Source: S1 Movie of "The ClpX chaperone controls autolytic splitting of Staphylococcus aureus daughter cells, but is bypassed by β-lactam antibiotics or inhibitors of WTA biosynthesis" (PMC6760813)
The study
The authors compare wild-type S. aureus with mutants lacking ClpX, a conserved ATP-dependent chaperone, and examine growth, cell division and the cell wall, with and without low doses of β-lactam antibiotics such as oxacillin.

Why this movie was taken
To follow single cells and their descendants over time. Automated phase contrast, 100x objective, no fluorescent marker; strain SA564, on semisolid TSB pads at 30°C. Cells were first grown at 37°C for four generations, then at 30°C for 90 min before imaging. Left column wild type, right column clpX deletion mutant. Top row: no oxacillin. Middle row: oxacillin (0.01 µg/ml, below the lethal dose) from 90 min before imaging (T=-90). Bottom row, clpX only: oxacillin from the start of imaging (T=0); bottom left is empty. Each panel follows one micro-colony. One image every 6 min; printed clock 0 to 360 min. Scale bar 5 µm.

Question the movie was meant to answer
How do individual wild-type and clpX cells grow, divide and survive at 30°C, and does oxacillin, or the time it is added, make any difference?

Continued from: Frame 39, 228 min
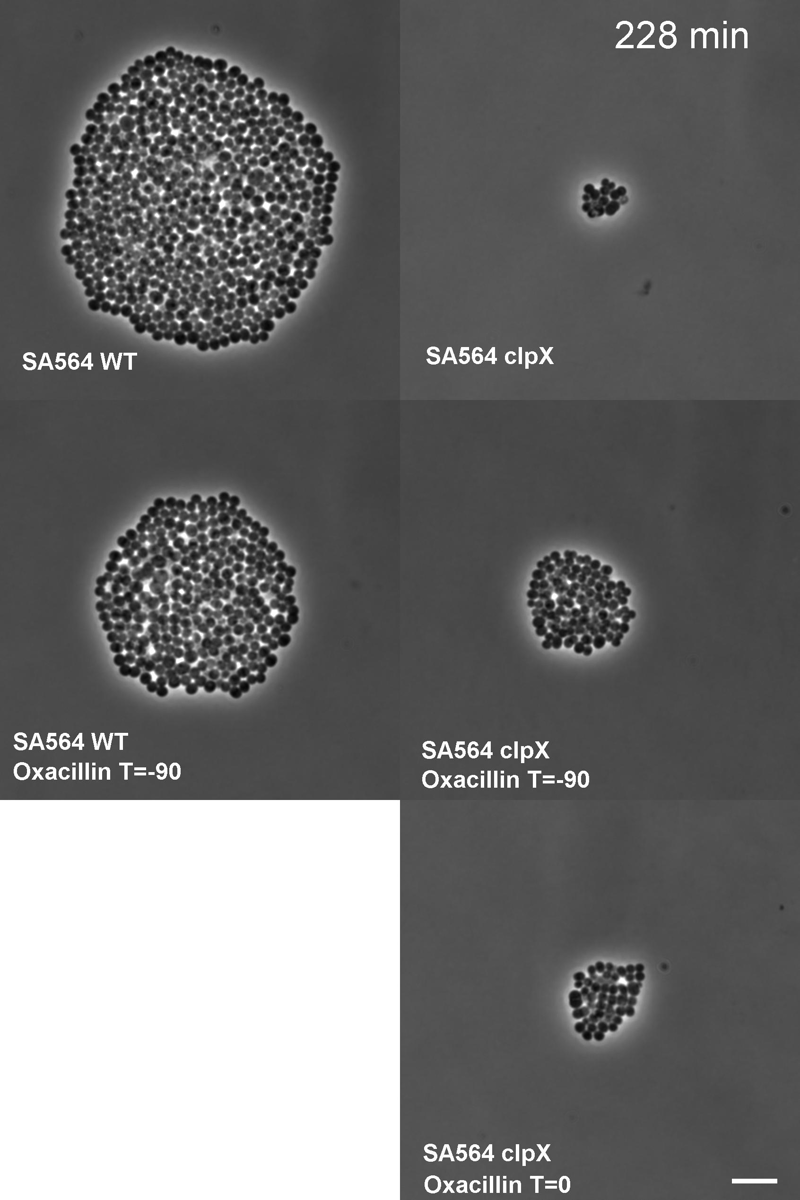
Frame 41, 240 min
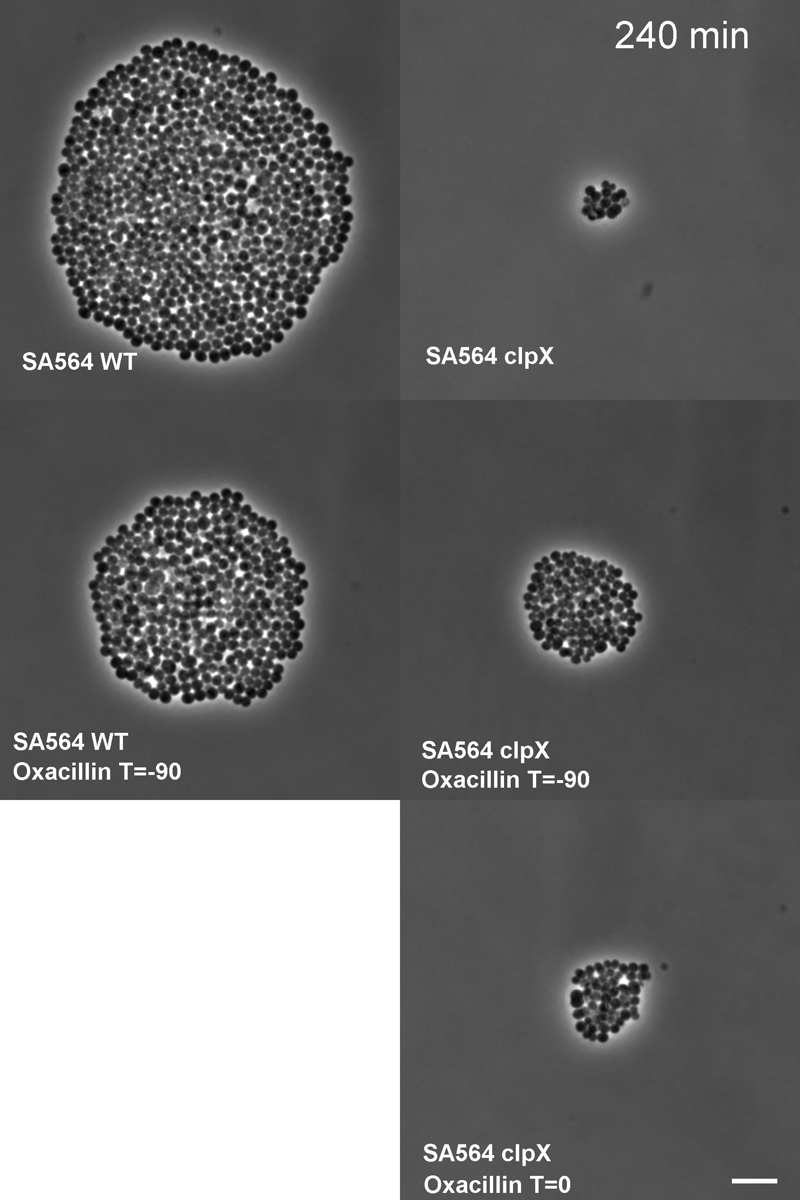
Pretreated clpX cells now match both wild-type colonies in relative spread. Their area grows nearly 1.2-fold, equivalent to doubling in about 50-55 min, while new daughters fill the remaining internal gap. Most stay small, round and dark, apart from the oversized coccus at the lower margin, which still does not split. Early oxacillin thus supports repeated division without ClpX, although the cause remains hidden.

Both wild-type colonies spread only about 1.15-fold. The treated colony's drop from nearly 1.3-fold shows how much 12 min rates fluctuate. Interior cells in both are grey and overlapping, so some growth is probably going upward, though cell cycles may also be lengthening. The swollen, two-lobed body inside the treated colony stays pale with a visible rim. Its continuity with the enlarged cells seen earlier makes a leaking or thinned cell more likely than a chance gap.

With oxacillin from time zero, clpX cells spread roughly 1.1-fold and extend one corner, while the enlarged edge cell persists. Untreated clpX cells show almost no growth and no fresh lysis; the earlier ghost stays at their edge.

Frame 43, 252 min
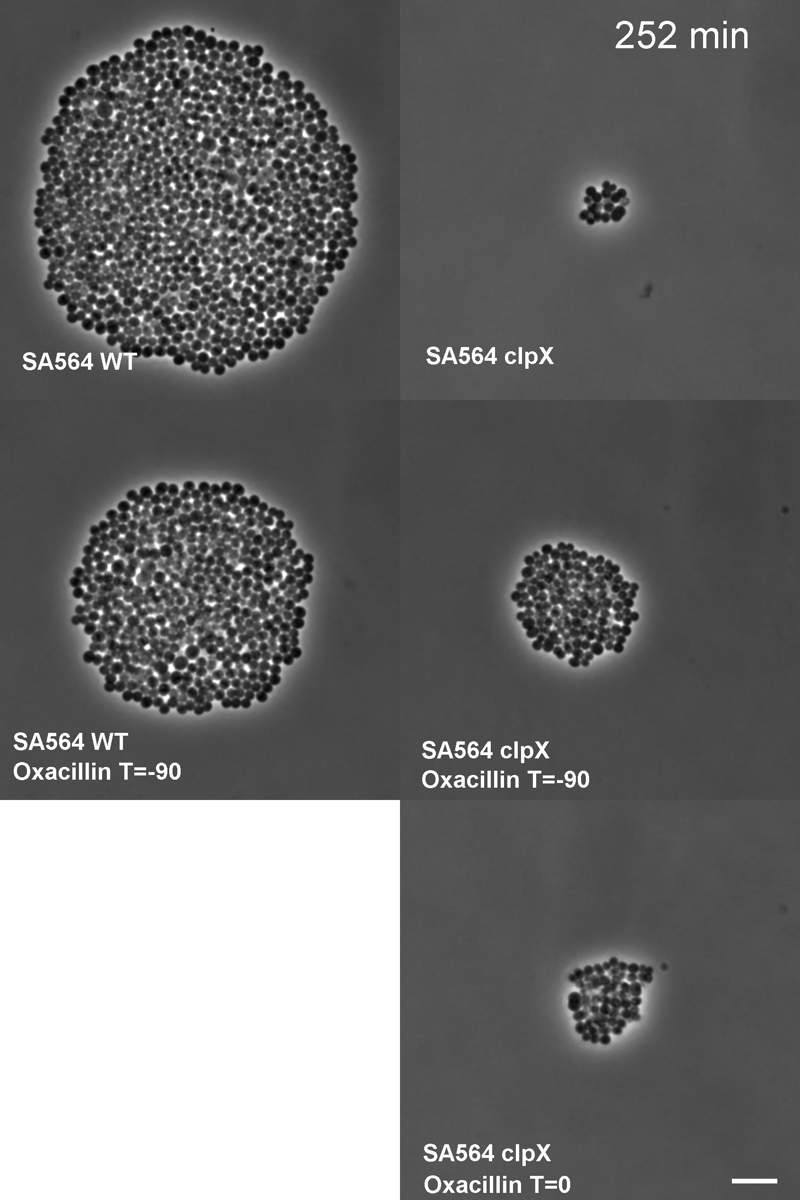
Pretreated clpX cells sustain their division cycle, with spread again nearly 1.2-fold. The oxacillin-treated wild type spreads slightly more, at roughly 1.2-fold, and the untreated wild type about as much. Equal relative spread at very different colony sizes need not mean equal cell cycles: the mutant's interior is now also turning greyer and tighter, so crowding may begin to hide its growth too.

Untreated wild-type cells close the bright interior gap and fill the indented flank, as daughters push neighbours into free space. In the treated wild type, the pale, two-lobed swollen body persists and is now bordered by bright gaps, so it is no passing focus change.

With oxacillin from time zero, clpX cells spread only about 1.05-fold. The enlarged edge cell still does not visibly split, while others add daughters around it. Untreated clpX cells gain nearly 1.2-fold in area, their largest step for hours: overlapping cells along the lower flank spread into a row of separate dark cocci. Some of these may be new daughters, so division may be resuming, but unstacking would also reveal hidden cells. The lysed cell's outline stays at the edge.

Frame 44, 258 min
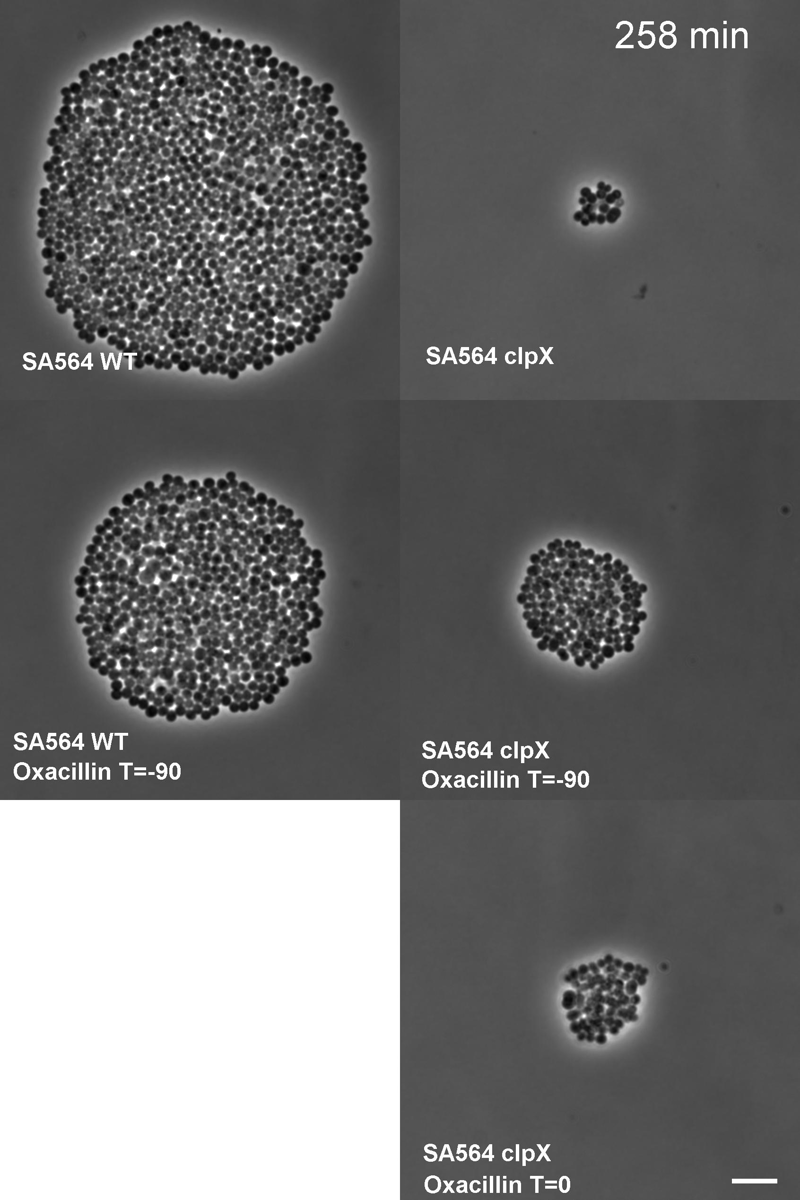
Wild-type cells and early-drugged clpX cells keep converting growth into separated daughters, while untreated clpX cells gain very little. In 6 min the untreated wild type and pretreated clpX colonies each spread about 6-7%, and the oxacillin-treated wild type slightly more. These steps are too small to rank the rates. Daughters round out the treated colony's indented sides, as pressure from growing neighbours would do.

Inside the treated wild type, the pale, swollen body beside bright gaps is visible at both times. Its persistence makes lost cytoplasm, perhaps through weakly cross-linked wall, more plausible, but a large cell held out of focus could look similar, and its neighbours remain intact.

With oxacillin from time zero, clpX cells gain little area, and the enlarged edge cell remains undivided, consistent with late drug leaving some cells stalled.

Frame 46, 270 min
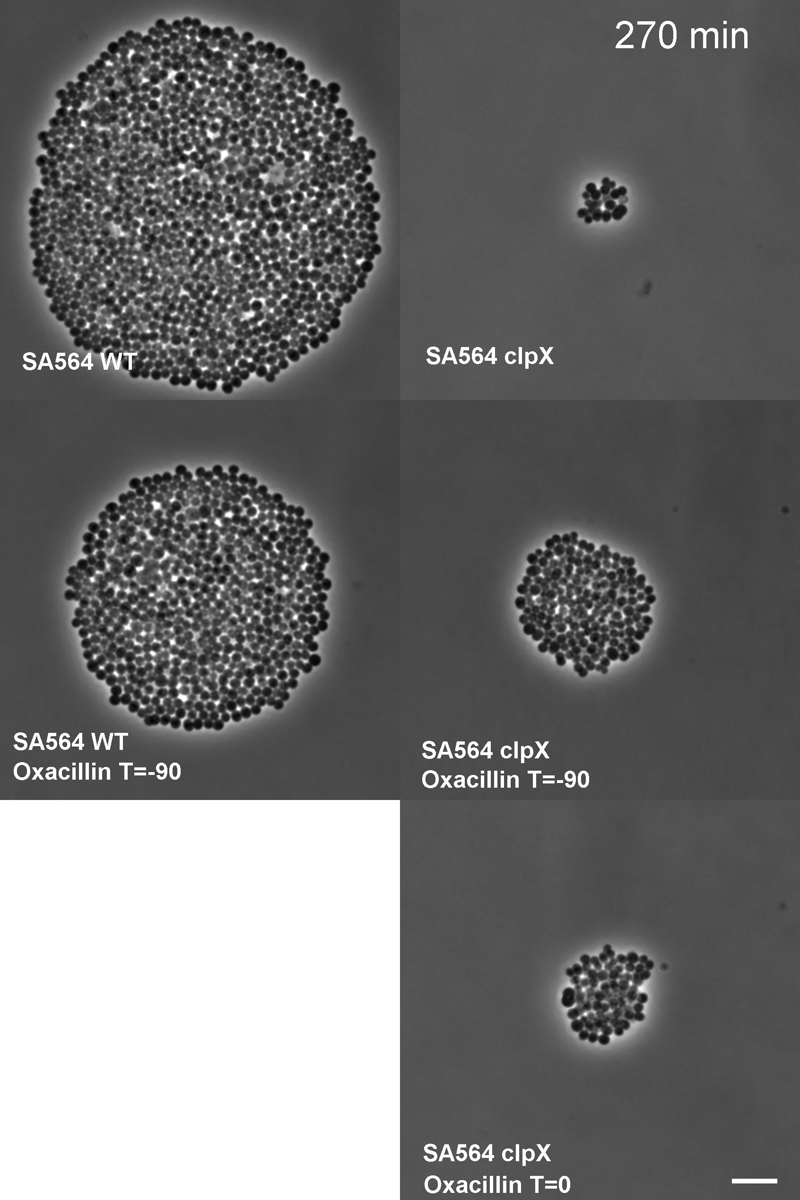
Wild-type and both drugged clpX lineages keep growing and separating daughters, with oxacillin apparently sustaining the mutant's cycle. The pretreated clpX colony spreads nearly 1.2-fold, against about 1.1-fold for untreated and slightly more for treated wild type, whose larger, greyer interiors may hide more growth.

In the untreated wild type, a flat, pale patch about one or two cells wide stands out in the interior by 264 min and persists at 270 min. A cell there may have lysed and lost its cytoplasm, since occasional death can occur without antibiotic, but a cell squeezed out of focus is possible. In the treated wild type, the bright gaps beside the swollen pale body close by 270 min, and the body itself is flattened but still paler than the cells pressing on it.

With oxacillin from time zero, clpX cells make a larger step, roughly 1.2-fold. The enlarged edge cell is longer and pinched into two lobes, as a division that has started but not separated would look. Untreated clpX cells gain a little under 1.1-fold, so they are very slow rather than fully arrested.

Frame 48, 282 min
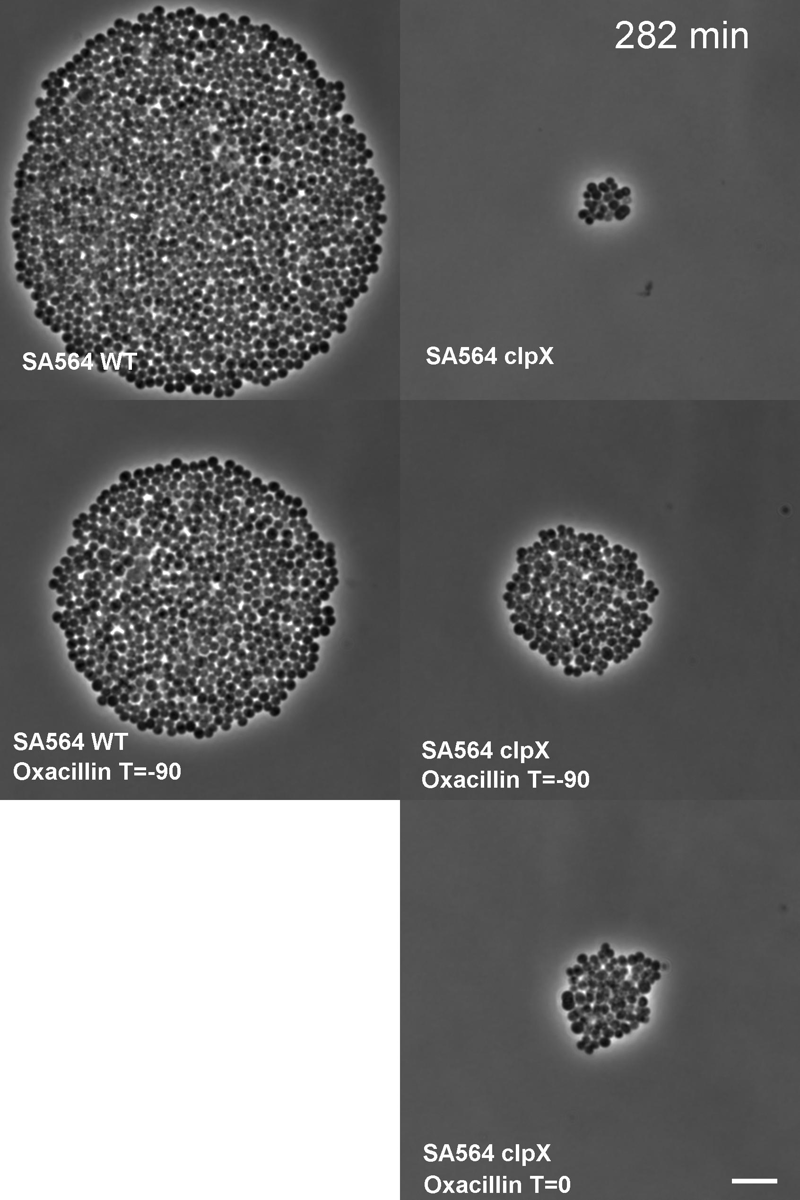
Oxacillin given early continues to support growth and daughter separation in clpX cells, whereas clpX without drug loses another cell. In the untreated mutant, a rather large coccus on the lower flank is fully dark at 276 min and a pale, shrunken outline at 282 min, while its neighbours stay dark and in focus. This repeats the earlier sudden loss at the edge and again points to lysis. The remaining cells gain almost no area, so death now offsets what little division there is.

The pretreated clpX colony spreads about 1.15-fold, slightly ahead of both wild-type colonies at roughly 1.1-fold, whose crowded interiors hide more growth. The flat pale patch in the untreated wild type fades by 276 min and is hard to find at 282 min as neighbours close in. A dead cell's collapsed envelope could be squeezed out this way, but so could a displaced cell returning to focus, so lysis there remains unproven. In the treated wild type, the swollen pale body loses further density and flattens, without spreading damage around it.

With oxacillin from time zero, clpX cells spread about 1.1-fold, mostly by extending two corners. The large edge cell stays in place without separating, so its two-lobed shape has not yet led to division.

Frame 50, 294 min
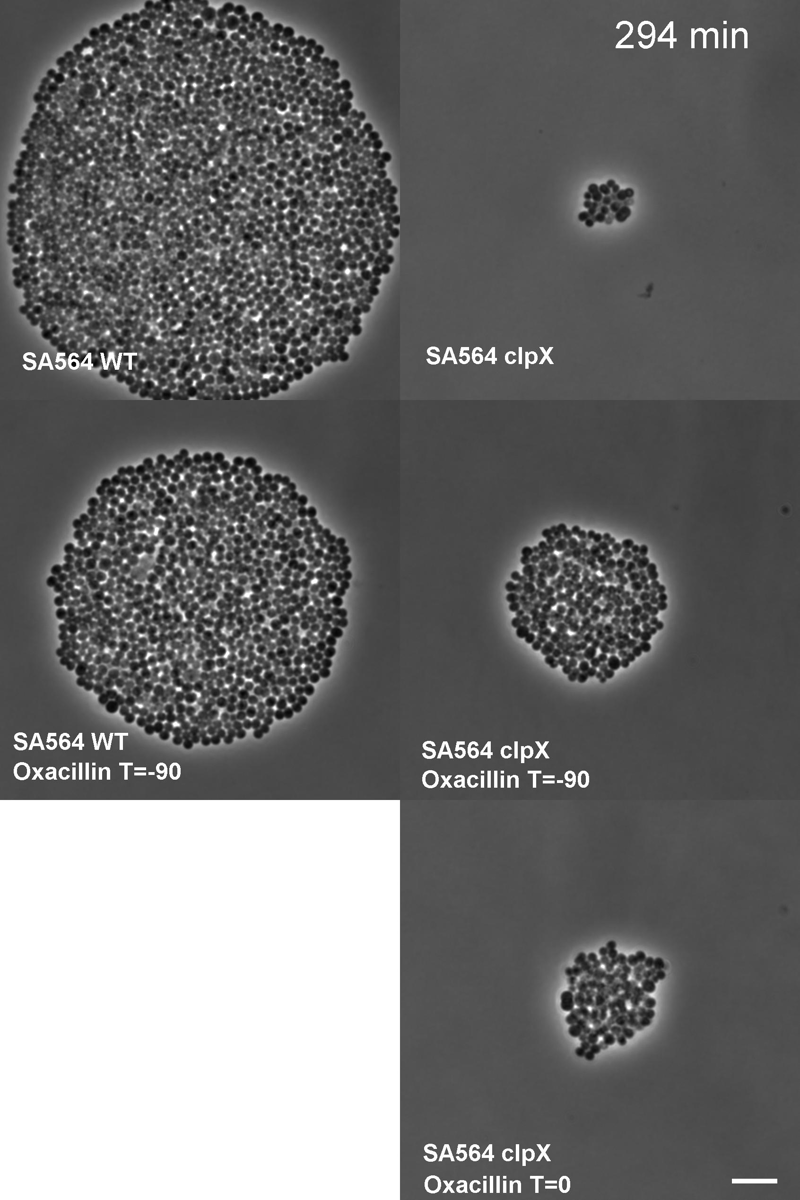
Wild-type and both drugged clpX lineages keep dividing at a nearly steady pace. Oxacillin-treated wild type and both drugged clpX colonies each expand a little over 1.1-fold, much as over the last interval. Spread cannot separate longer cell cycles from upward growth in the crowded, greyer interiors. The untreated wild type now reaches the edges of the imaged area, so its spread no longer measures its growth.

Inside the treated wild type, the flat, pale body one or two cells wide persists throughout among dark, intact neighbours and is now nearly as bright as the gaps between cells. A swollen cell that lost its cytoplasm and left a collapsed envelope now seems more likely than a defocused one. Oxacillin-weakened wall could explain it, but sporadic death could too, and the surrounding cells keep growing.

With oxacillin from time zero, clpX cells fill out their margins while the large edge cell still does not separate. Untreated clpX cells gain almost no area and lose no further cell; both earlier ghosts remain as pale outlines at their edge.

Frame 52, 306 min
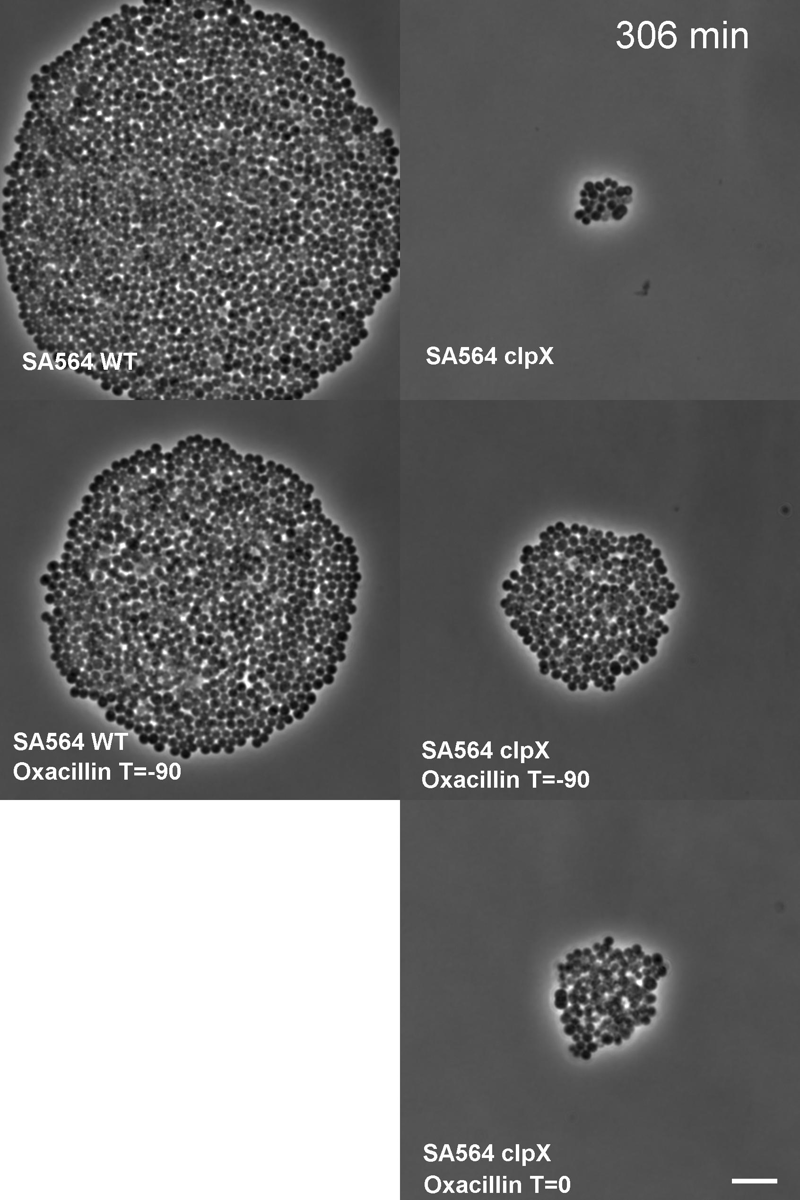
Wild-type and drugged clpX cells keep growing and separating daughters. The treated wild-type colony spreads a little over 1.1-fold and the pretreated clpX colony about 1.15-fold. The mutant's margin becomes scalloped as daughters push outward at several points, suggesting uneven local division or sticking to the pad. One coccus on that margin is dark at 300 min and pale at 306 min, with its neighbours still dark. At an uncrowded edge, so sudden a loss of density is more likely lysis than tilting, so early drug does not protect every cell. Another pale cell inside the colony is harder to read, because crowding could put it out of focus.

In the treated wild type, the flat, pale body persists at 300 min, then narrows by 306 min as intact neighbours press in. This would fit a collapsed envelope being squeezed, though the moment of rupture was never seen.

With oxacillin from time zero, clpX cells spread about 1.1-fold. The large edge cell remains two-lobed and joined, consistent with delayed daughter separation. Untreated clpX cells shift slightly, gain only a few percent in area, and show no fresh lysis.

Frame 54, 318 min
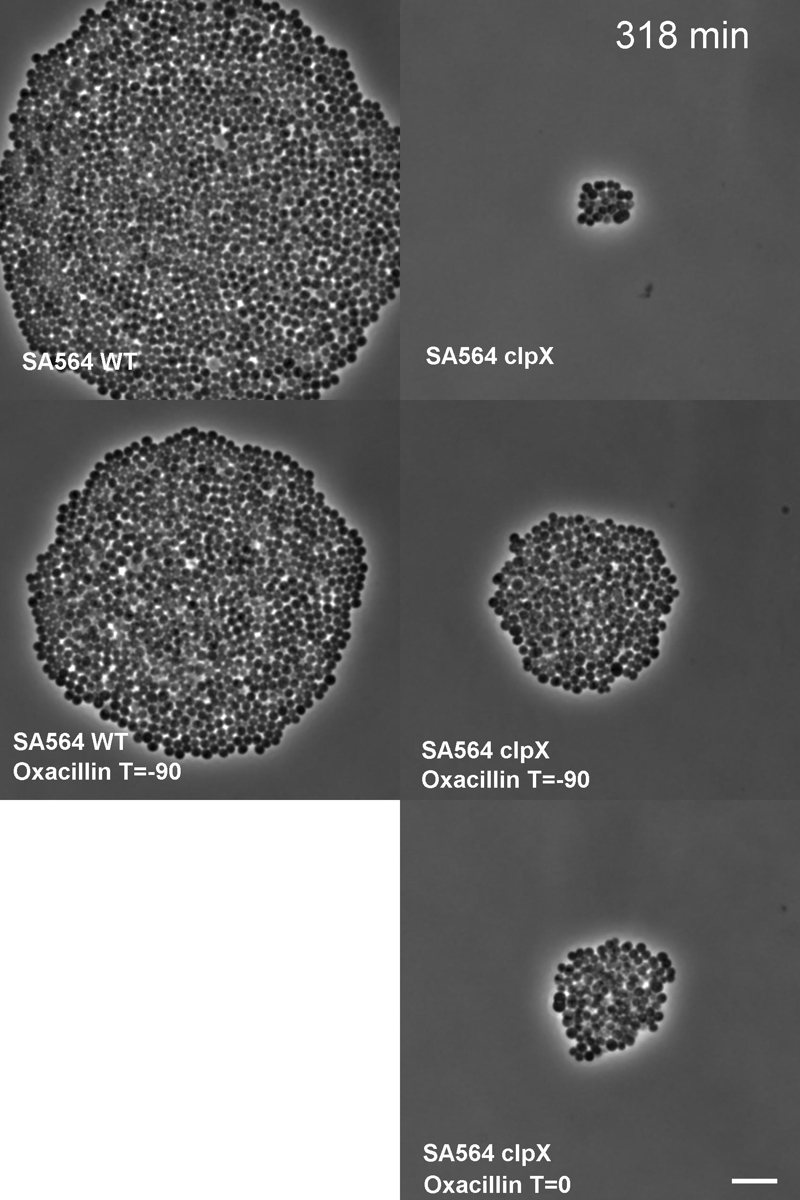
Wild-type cells and both drugged clpX lineages keep producing separated daughters, and the late-drugged clpX cells now match the early-drugged ones. Both mutant colonies spread about 1.17-fold, against about 1.1-fold for the treated wild type. The wild type's lower figure probably reflects crowding in a much larger colony. In the late-drugged cluster the gain comes mainly along the flank opposite the large edge cell, which stays two-lobed and joined, so delayed separation persists beside dividing neighbours.

In the untreated wild type, a flat, pale patch about one cell wide lies among dark, intact neighbours at 312 and 318 min. It may mark a cell that lost its cytoplasm, which would weaken the case for blaming similar patches in the treated colony on oxacillin. In that colony, the loose lower patch brightens at 312 min, then closes as neighbours move in, and the swollen cell's pale remnant is squeezed down to about a cell's width.

At the pretreated clpX margin, the cell that paled at 306 min shrinks to a faint remnant, as a collapsing envelope would, which strengthens lysis there. Untreated clpX cells gain about 7% in area and pack closer, without new lysis.

